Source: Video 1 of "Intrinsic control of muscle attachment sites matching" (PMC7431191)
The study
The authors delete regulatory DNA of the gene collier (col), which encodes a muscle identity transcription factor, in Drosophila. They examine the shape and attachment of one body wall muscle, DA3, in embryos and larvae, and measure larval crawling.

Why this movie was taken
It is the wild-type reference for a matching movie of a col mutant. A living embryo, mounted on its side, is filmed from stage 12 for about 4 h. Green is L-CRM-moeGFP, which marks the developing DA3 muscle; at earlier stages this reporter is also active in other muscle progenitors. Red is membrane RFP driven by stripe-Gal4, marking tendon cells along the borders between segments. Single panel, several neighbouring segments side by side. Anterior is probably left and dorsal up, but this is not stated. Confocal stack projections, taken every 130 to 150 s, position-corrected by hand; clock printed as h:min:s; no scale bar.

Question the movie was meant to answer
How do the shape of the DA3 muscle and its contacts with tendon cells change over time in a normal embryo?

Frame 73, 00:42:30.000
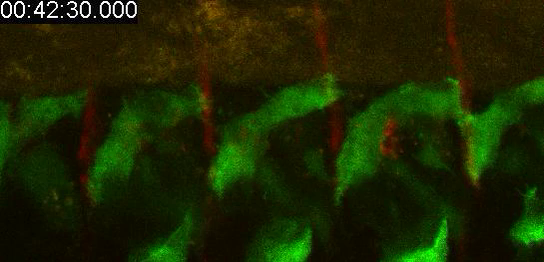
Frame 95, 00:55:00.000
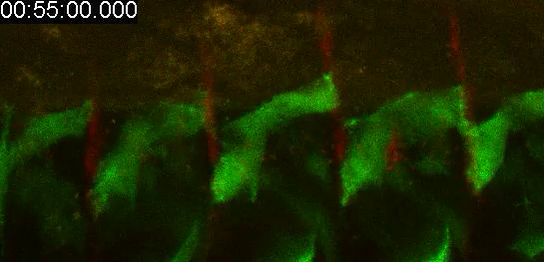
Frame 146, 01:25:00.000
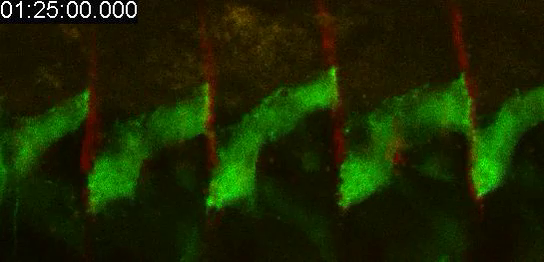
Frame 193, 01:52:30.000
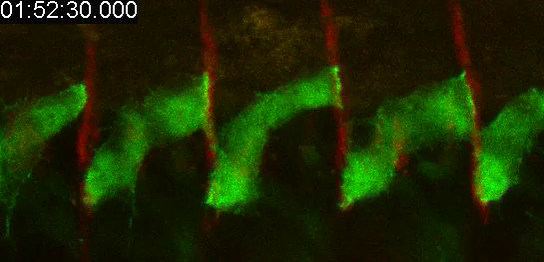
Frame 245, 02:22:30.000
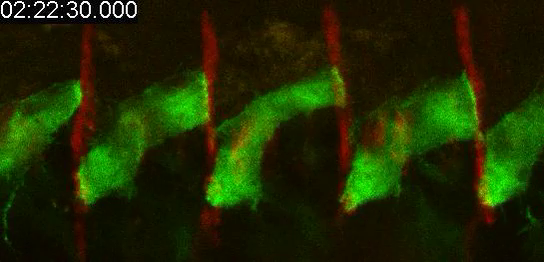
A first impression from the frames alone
The anterior DA3 contact shortens toward its ventral tip, so attachment may be refined by unzipping from tendon cells as well as by spreading. Seen in frames: from about 00:42 to 01:30 the rearmost muscle lies along the tendon row over a long stretch, from the corner it shares with the muscle in front to its ventral tip. From about 02:27 a dark notch opens between the row and the muscle's dorsal limb. By about 03:05 to 03:12 close contact is confined to the ventral part, where moesin-GFP and tendon-cell RFP overlap strongly. My notes stressed that no end let go, which hides this partial loss of contact. Established: mature DA3 attaches ventrally at the anterior border. Inference: an initially broad contact is pruned to its ventral part while the retained part strengthens. Tissue stretch, rolling, or muscle content leaving the dorsal corner could give the same outline.

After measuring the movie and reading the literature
Muscle's front edge leaves upper tendon cells first
In one of four segment borders filmed in a normal fly embryo, the front edge of a developing muscle first lies along a long row of tendon cells and then comes away from the upper end downwards, staying only at its lower tip; the study's authors already report this retraction.

The tests that would settle contact (optical sections, an adhesion marker, a second wild-type embryo) are not available, and the one other movie does not repeat the dorsal-first order.

A larval body wall muscle must choose which tendon cells to hold. DA3 ends up slanted: rear end on dorsal tendon cells, front end on lateral, more ventral ones. The first reader noticed that the rearmost DA3 seems to begin with a long anterior contact and finish with a short ventral one.

At that border, 1 of 4 in the movie, this is there. Measured just behind the traced tendon row, the contact run shortens from about 65 to 45 px while the interval from the preceding muscle's corner to this muscle's tip lengthens from 55 to 84 px. Signal in the dorsal third drops from 0.79 to 0.06 of the muscle body; the ventral third stays at 0.80. Positions nearest the preceding muscle fall below threshold at frames 185-189, the middle at about 335, and the ventral tip never. The gap is obvious by eye, though it partly opens beneath a thin corner bridge. Overall brightness is steady.

Much speaks against a general rule. Of the other three borders, one never has dorsal apposition, one has a weak, brief one while its contact grows, and one loses a little, noisily. The ventral overlap of muscle and tendon signal rises and falls; steady strengthening is not shown. Loss starts at about 01:25-01:47, earlier than stated. In the mutant movie two of four borders lose apposition from the middle while dorsal signal remains, and two stay dorsal. This agrees with the paper's statement that dorsal contacts are not withdrawn in the mutant, where most segments are transformed or branched.

The likeliest explanation is that this DA3 explores dorsal and lateral tendon cells and keeps only the lateral ones. Stretch alone cannot shorten a contact, though it may help open the gap. Depth is the main open rival: a projection shows well that muscle signal leaves, less well that it ever touched. Adhesion, active release and the cue are untested, so 'unzipping' is inference.

The source paper already says this, citing this movie: stable lateral attachment and retraction from dorsal tendon cells, drawn in Figure 4B, with repulsion by the preceding muscle proposed in Figure 5. Slit on tendon cells is a reported stop signal for DA3. What I did not find in print is the measured length and order, from one segment of one embryo. A known result with a small quantitative addition.

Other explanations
1. Tissue stretch: the B4 interval grows 55 to 84 px and B1-B2 spacing 117 to 160 px. For: timing overlaps. Against: absolute contact length falls; the dorsal third falls 0.79 to 0.36 while the interval has grown only 55 to 67 px. About 25% as a main cause; it may help open the gap.
2. Projection overlap: the early dorsal part lay at another depth and never touched. Late absence of green in a projection argues for absence through the imaged stack; early presence is weak evidence of contact. About 20%; untested.
3. Redistribution of muscle content or reporter: the dorsal corner thins before it opens (profile 101-130 at f91, 45-96 at f245, 19-45 in the first 10 px at f320). A thin sheet below detection could still touch. About 20% as a contribution.
4. Bleaching, drift, focus or compression: ventral third, body signal and overall green are steady, and the row itself is the reference. Under 5%.
5. Tendon row thickening into the fixed strip: the measured edge is 6.4-7.2 px throughout, though capped at 8, and the gap is plain by eye. Under 5% at B4. In Video 2 the tendon row does bulge into the gap, so there it may contribute.
These overlap and do not sum to 100%.

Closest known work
Nearest, opened: PMC7431191 (source paper). Same event, muscle and movie; states retraction from dorsal tendon cells and possible homotypic repulsion. Left as new: only a measured contact length and order at one border.
PMC5087687 (opened at passages): Slit-N on tendon cells as a short-range repulsive stop signal for DA3, citing Ordan et al. 2015 (not opened); a possible cue, no anterior contact loss in the passages read.
PMC6127725 (opened at passages): filopodia of lateral transverse muscles are downregulated as integrin attachment forms; other muscles, no loss of a broad contact in the passages read.
PMC8762229 (opened at passages): laminin and Kon-tiki in myotube migration; no such refinement in the passages read.
PMC3293800 (abstract only): Wnt5/Ryk in attachment site selection of lateral transverse muscles.

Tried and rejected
Longest-run contact length was noisy at B1-B3 before about f200 because early tendon signal is faint; thirds were used to compare borders. Rejected: steady strengthening of the ventral overlap; generality across segments; bleaching and saturation. My first, by-eye reading that Video 2 repeats the finding was narrowed after measurement: shortening at 2 of 4 borders, but from the middle, with dorsal signal kept. That measurement uses a fixed strip on mutant muscles, one near the image edge late, and GFP fades to roughly half after f330.

